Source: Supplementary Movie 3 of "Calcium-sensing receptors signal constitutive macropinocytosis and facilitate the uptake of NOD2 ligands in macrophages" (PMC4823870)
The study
The authors work with primary human monocyte-derived macrophages, grown from donor blood for 7 days with M-CSF. They ask how macropinocytosis (bulk uptake of fluid into large vacuoles) is controlled in cells not stimulated by added growth factor, and test the role of extracellular calcium and of the calcium-sensing receptor CaSR, a G-protein-coupled receptor.

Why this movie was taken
It is the drug-treated partner of a movie of untreated macrophages. The cells were pretreated with NPS2143 (10 µM), a selective CaSR antagonist, then filmed live in calcium-containing medium by differential interference contrast (DIC). There is no fluorescent marker; grey levels show relief and outline only. Single panel, one main cell, with part of another at the upper right edge. The caption gives one image every 30 s for 15 min; the file has 40 frames, more than that implies, so the exact duration is uncertain. No clock or scale bar is visible in the frames supplied.

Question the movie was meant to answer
What do the cell edge and surface of a macrophage do over time when CaSR is blocked, and is there any membrane ruffling?

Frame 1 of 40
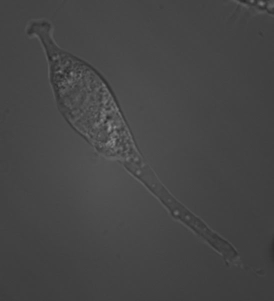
This human macrophage normally drinks continuously. Actin polymerising under the plasma membrane, driven by Rac-family GTPases and phosphoinositide signals, raises sheet-like ruffles; some fold back and seal, trapping medium in macropinosomes that shrink and mature toward lysosomes. M-CSF-differentiated human macrophages can do this without acute growth-factor stimulation. The proposal tested here is that extracellular calcium, sensed by CaSR and relayed through its G proteins, supplies the tonic signal. NPS2143 blocks that receptor while calcium stays in the medium, so loss of ruffling would point to CaSR signalling rather than calcium shortage.

The cell is already in drug and strongly polarised. Its thick body is packed with granules, probably endosomes, lysosomes and mitochondria, with a smoother area that may be the nucleus. One end narrows to a short neck with a small flared tip, possibly a lamella; the other extends a long process carrying a few round vesicles and ending in a frayed tip with a thin strand, perhaps a retraction fibre. The flanks are mostly smooth, with no obvious folded ruffles or large clear vacuoles; only a faint thin margin shows where the body meets the process. One frame cannot reveal whether these edges are moving, or which end leads.

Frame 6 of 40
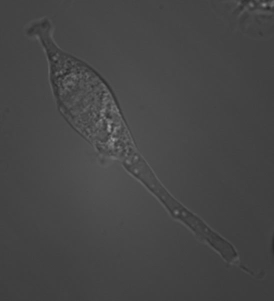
With CaSR blocked, this macrophage stays internally active while its surface remains mostly quiet. Granules in the body rearrange from frame to frame, and in the long process one vesicle draws closer to a nearly stationary neighbour, probably through microtubule-motor transport. The cell is therefore alive, and its smooth flanks cannot be put down to general shutdown. Both ends hold their positions, suggesting that adhesion and cortical tension keep the cell stretched without net migration.

Actin-based protrusion is not wholly abolished. The thin margin where the body meets the process becomes a small, faint tuft, while the flared tip and the frayed end of the process remodel slightly. The neighbouring macrophage, which began with only fine projections, extends a thin rounded sheet by the last two frames. That sheet looks like a flat lamella, though one plane cannot exclude a ruffle. I see no ruffle folding back and no new large vacuole in the main cell, consistent with suppressed macropinocytosis, but the interval is short.

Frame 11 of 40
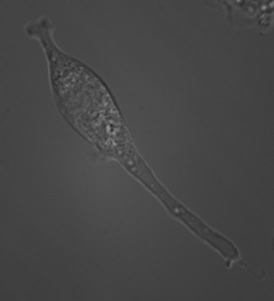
The blocked macrophage still confines surface activity to its extremities and the tuft at the process base, with no ruffle closing into a visible vacuole. The tuft changes shape and grows fainter without spreading along the body, while a slight bulge on the flank smooths out. At the end of the process, a small stub regrows where one had faded, beside the persistent thin strand. It could be a local actin protrusion or a bleb-like outpocketing; DIC cannot tell. Both ends stay in place, so the cell is probably still anchored.

Inside, granules keep shuffling, and the two vesicles in the process close their gap until they nearly overlap. They may be docking or fusing, but could simply lie at different depths.

The neighbour does ruffle. A narrow curved ridge sharpens near the margin of its thin sheet and sweeps inward, toward the cell body, as ruffles usually do, while farther along the edge a crumpled, folded lobe rises. Under the same drug, therefore, this cell can still lift and carry back membrane folds, although I cannot see any of them seal.

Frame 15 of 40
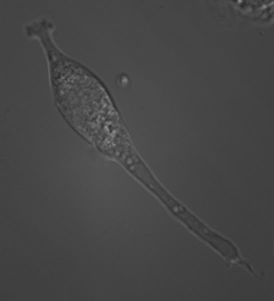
With CaSR blocked, this macrophage remodels only its tips, and its flanks stay almost smooth, with no ruffle folding back and no new large vacuole. The stub at the end of the process is at its most distinct in the first two frames, then shrinks to a small remnant as the neighbouring strand becomes thicker and darker near its base. Membrane and cytoplasm may have flowed into the strand, or actin may have reinforced it, though it could simply have moved into focus. The stub never broadened into a lamella; this is the second time one has come and gone at this spot. The tuft at the process base fades further, so that protrusion is not being sustained either.

Granules still shuffle in the body, while the paired vesicles in the process stay together without clearly fusing. The neighbour's curved ridge stops its inward sweep near the granular edge and fades there, and the folded lobe flattens into a rounded edge with a faint margin. That is how a ruffle ends when it subsides; no vacuole is seen to form from it. The round body near the main cell's flank drifted in from the medium, so it is neither a macropinosome nor something this cell shed.

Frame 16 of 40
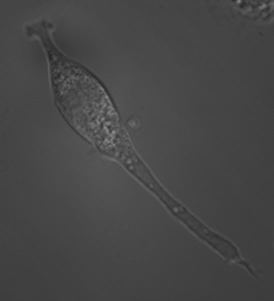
The CaSR-blocked macrophage barely changes its surface over this single step. The flanks stay smooth, the flared tip and the process hold their positions, and no ruffle rises or closes into a vacuole. Its granules rearrange slightly in the body, so organelle movement continues while the cortex stays quiet. In the process, the paired vesicles neither separate nor clearly merge, which makes a brief chance crossing less likely but does not establish docking.

At the end of the process, the strand keeps its thicker, darker form and the stub beside it remains only a remnant, so this end has not begun a new lamella.

The round body shifts a long way along the flank to lie beside the narrowing body, a jump that fits free drift in the medium. The macrophage raises no visible cup or ruffle toward it, though the body is out of focus and may not be touching the cell. The diffuse shadow beside the neck has no membrane edge and should not be read as a ruffle.

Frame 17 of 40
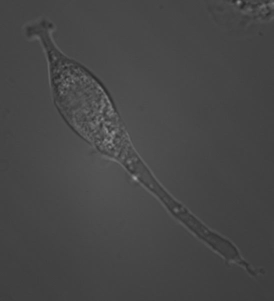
The CaSR-blocked macrophage again changes only at its far tip, while its flanks stay smooth and no ruffle or new large vacuole forms. The strand at the end of the process, a single taper one frame ago, now looks kinked, probably through local actin remodelling or a small membrane swelling, though the free end could have swung into focus. The small knob just beyond it is not new: it has sat at the same place since the first frame and only faded briefly, so it probably marks a fixed attachment to the substrate. The tuft at the process base is a little more distinct but does not spread. The paired vesicles stay together and the body granules still shuffle.

The neighbour extends a faint, thin margin beyond its granular edge again, probably a flat lamella, so its protrusions come and go under the same drug.

A bright point now sits on the edge of the process near its base. It lies where the drifting round body's steady path would carry it in one step, so it is almost certainly that body crossing the process. No membrane fold surrounds it, and it is not evidence of uptake.

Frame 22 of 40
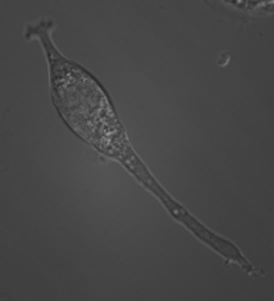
With CaSR blocked, this macrophage keeps its membrane remodelling at the extremities, and no ruffle folds back along the smooth flanks. At the far end of the process, the base of the strand broadens gradually, so the thick, cytoplasm-filled end pushes outward by about half a process width toward the fixed outer knob, which does not move. The strand breaks up into small knobs and folds on the way, and the side stub becomes distinct again at its old spot. Cytoplasm is probably entering membrane already extended and anchored; no lamella spreads. The tuft at the process base condenses into a small dark projection, with a very faint outline beginning to show beside it in the last frame. At the opposite end, the flared tip thins into more separate lobes but stays in place, probably still adherent.

Body granules keep shuffling without producing a large clear vacuole, and the paired vesicles remain together. The neighbour keeps its faint sheet for most of the interval, then draws its margin back, another sign that protrusions remain reversible under the drug.

The round body that crossed the process reappears beyond it and drifts on at the same pace, so it was neither held nor taken up.

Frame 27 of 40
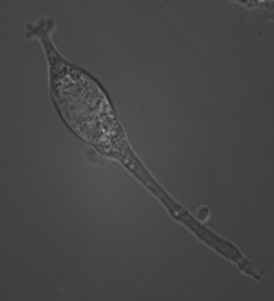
The CaSR-blocked macrophage still makes small, local protrusions, but none develops into a ruffle that folds back and seals. At the process base, the dark tuft gives way to a faint, rounded veil with a visible rim that lasts through these frames. It is probably a thin actin-supported membrane sheet, possibly a weak ruffle partly out of focus; it widens a little but stays at this one patch and leaves no vacuole behind.

At the far end, the side stub fades while the strand thickens into a lobed, constricted extension with a small hooked tip, so that the broad part of the process now reaches almost to the fixed outer knob. As it fills, the folds and constrictions along it shift inward, toward the cell body. That pattern fits membrane folds being carried rearward by actin flow while cytoplasm moves outward past them, though flow itself is not visible here. The flared tip stays anchored, granules keep shuffling, and the paired vesicles remain distinct, so fusion looks less likely.

The neighbour withdraws its edge, leaving faint radiating lines that may be retraction fibres still attached to the substrate.

The round body drifts in and comes to lie beside the process, which raises no cup toward it; contact is uncertain.

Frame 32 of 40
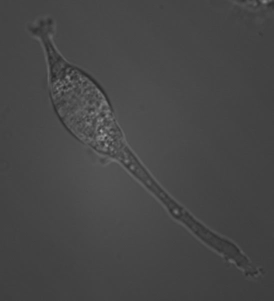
The CaSR-blocked macrophage lets its one candidate ruffle subside without visibly taking up fluid. The rounded veil at the process base lingers, fading and changing outline, then shrinks to a faint remnant beside a small tuft at the junction with the process. Actin support was probably lost and the sheet drawn back, though part may have left focus. No large clear vacuole appears beneath it, so it probably did not close into a macropinosome.

At the far end, the constriction that set off the lobed strand moves inward and merges into the broad part of the process, leaving a short frayed tip with small knobs. Cytoplasm is probably filling an existing protrusion, because the outermost tip gains almost no ground. The side stub rises again at its old spot for a few frames and then fades, so this short stretch of edge protrudes repeatedly. The flared tip stays anchored, and granules keep shuffling between flanks that remain almost smooth.

The round body passes across the process within one frame, lies clear of it in the next, then leaves, so it was neither held nor engulfed. The neighbour briefly raises a small curved fold at its margin and lets it sink, and by the last frame a very faint sheet may be returning, so its edge is not at rest.

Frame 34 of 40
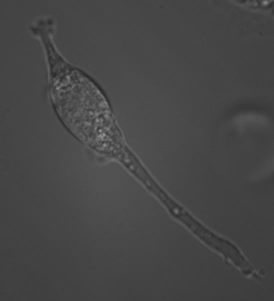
The CaSR-blocked macrophage lifts its surface at a new place: on the flank beside the neck, a faint out-of-focus smudge appears outside the membrane, and by the second frame a pale streak lies just inside it. This may be a small fold or ruffle rising out of the focal plane, or a local bulge as the shoulder of the body narrows toward the neck. No cup is seen, and the streak cannot yet be called a vacuole.

At the end of the process, the broad cytoplasm-filled part reaches closer to the frayed tip, which narrows to a short thin strand and the fixed outer knob. The outermost point hardly moves, so cytoplasm is probably still settling into membrane already extended rather than actin driving a new lamella forward. The tuft at the process base softens to a low, faint fringe and does not rebuild its earlier veil. The flared tip stays anchored, body granules continue to rearrange, and the rest of the flanks stay smooth.

The neighbour shows a faint, mottled sheet beyond its edge again. A small round body beside the process is gone after one frame. The large blurred arc that follows lies well away from the macrophage, so it is probably a floating cell or debris, not a ruffle.

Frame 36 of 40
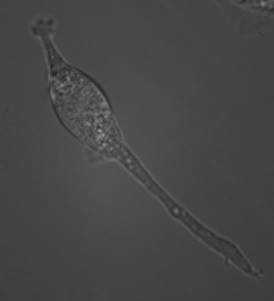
The CaSR-blocked macrophage keeps its new surface irregularity on the flank beside the neck: the pale streak under the membrane brightens and the smudge outside it remains. A standing fold seen partly edge-on would look like this, and so would a small elongated vacuole under the membrane; no ruffle was seen to close over it, so uptake is not shown.

At the same time the cell rounds off the end of its process. The ragged knobs at the base of the outer strand smooth into a blunt, cytoplasm-filled taper, while the outer knob keeps its position. Membrane tension or continued filling probably absorbs these small folds. On the adjacent edge, the recurrent side stub becomes a short, sharp spike, perhaps an actin protrusion or a retraction fibre, and does not broaden into a sheet.

The tuft at the process base flattens into a fainter, more angular fringe. Granules keep rearranging in the body while the flared tip stays in place, so the cell remains active and probably anchored. The neighbour's faint, mottled sheet becomes slightly clearer, so it is protruding again under the drug.

The blurred arc is gone after one frame and leaves the membrane unchanged, supporting a floating object.

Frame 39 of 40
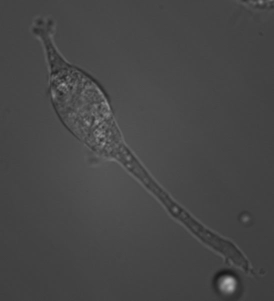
The CaSR-blocked macrophage stops filling the end of its process and, if anything, draws it back slightly, still without a closing ruffle. The smooth taper turns blunt and uneven, while the outer strand thins to faint remnants with its knob in place. Cortical tension is probably pulling cytoplasm back from a membrane tether still attached to the substrate, although a small focus shift could also thin the strand. The neighbouring spike persists as a short hooked projection and never broadens into a sheet.

On the flank beside the neck, the pale streak stays bright and then starts to dim as the smudge outside it fades. A fold that is flattening would behave this way, which makes a lasting new vacuole less likely. The tuft at the process base shrinks to a faint patch, so its earlier veil does not recover. Body granules keep rearranging, while two vesicles near the process base stay separate and a larger one farther out hardly moves. The neighbour draws its faint sheet in again to a few short projections.

The round bodies beside the process appear only in the last frame, so they are probably floating; the macrophage extends no cup toward either.

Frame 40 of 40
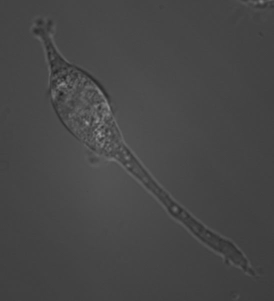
The CaSR-blocked macrophage ends the movie still remodelling its extremities, with no ruffle folding back and no new large clear vacuole. The broad end of the process shortens a little more, continuing the slight withdrawal of the last few frames, although a short dark taper again projects from it; the outer knob nearly fades, either from loss of focus or as its tether thins. The hooked spike becomes a blunter nub, and the tuft at the process base is a little more distinct but still local.

The pale streak on the flank beside the neck dims further and the smudge outside it is gone, as expected for a fold that has subsided. A tiny bump shows on the opposite flank, too brief to interpret. Body granules shift again, the process vesicles hold their places, and both round bodies have moved away from the process without being engulfed.

Across the movie, the cell stays active and anchored with little ruffling beyond one veil and one small flank fold. In the companion movie, untreated macrophages raise large folded ruffles throughout. The contrast fits CaSR supporting constitutive ruffling, but it rests on a few cells, and DIC could miss small macropinosomes.

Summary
Human macrophages normally raise actin-driven ruffles, some of which close around fluid to form macropinosomes. The idea tested here is that CaSR and its G proteins, sensing extracellular calcium, sustain this activity. Timing is uncertain: 40 frames span about 15 min if the caption's duration is right, or 20 min at its 30 s interval.

With CaSR blocked, the macrophage stayed elongated and anchored, its granules moving between mostly smooth flanks. Its residual protrusion was local. A tuft at the process base faded by frame 15 (about 5–7 min), condensed by frame 22 (8–11 min), became a faint veil around frames 23–27 (8–13 min) and subsided by frame 32 (12–16 min), leaving no visible vacuole. On the flank beside the neck, a small fold-like irregularity appeared in frames 33–34 and faded by frame 40. At the process tip, the broad cytoplasm-filled end advanced by about one and a half process widths between frames 13 and 27, up to an outer knob that never moved, then drew back slightly after frame 36. The neighbour raised a ridge that swept inward (frames 7–14), and extended thin sheets again at frames 17–21 and, faintly, 32–38.

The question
The movie answers it partly. The CaSR-blocked macrophage keeps quiet flanks, remodels mainly its tips and one patch at the process base, and shows no ruffle folding back and sealing. Ruffling is not strictly absent: the veil and the flank fold could be weak ruffles, and the neighbour's inward-moving ridge is a probable true ruffle under the drug. Moving granules argue against general shutdown. The untreated partner is very different: three cells raise large, crumpled ruffles throughout, and edge movement per length of cell border is more than twentyfold higher there, in one field of each. That fits CaSR supporting ruffling, and NPS2143 is reported to block constitutive macropinocytosis in human macrophages while sparing growth-factor-induced macropinocytosis and phagocytosis (PMC6176211). These two movies alone cannot prove cause; more cells and a measure of fluid uptake are needed, and one DIC plane can miss dorsal ruffles and small macropinosomes.

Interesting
1. The macrophage protrudes repeatedly at two fixed places: the patch at the process base and a stub near the process end (distinct around frames 1–3, 7–14, 18–24 and 29–31, then a spike). In untreated cells the largest ruffles also cluster where body meets process, so the base patch may be a normal ruffling site running at low level through incomplete inhibition or a CaSR-independent input. I am confident of the recurrence, not the cause. Imaging F-actin, active Rac and PIP3 with dextran uptake, across NPS2143 doses and after CaSR knockdown, would test it.

2. As the process end fills, its folds and constrictions move inward while the outer knob stays fixed (frames 21–32). Rearward actin flow may carry the folds while cytoplasm moves outward into an anchored tether. Meanwhile the shoulder beside the neck narrows by about a quarter and the body swings sideways by about a tenth of its width, but the mid-body hardly thins, so wholesale transfer of body cytoplasm is not shown. I am moderately sure of the motion, not its driver. Labelled actin, myosin inhibition and volume imaging would help.

3. The pale streak under the flank membrane (frames 34–40) could be a subsiding fold or a small vacuole. Its dimming together with the smudge outside favours a fold, with low confidence. Confocal stacks with 70 kDa dextran would decide. The paired process vesicles give no sign of fusing: a fainter partner stays visible to the end and lies farther from the bright one in frame 40 than in frame 15.

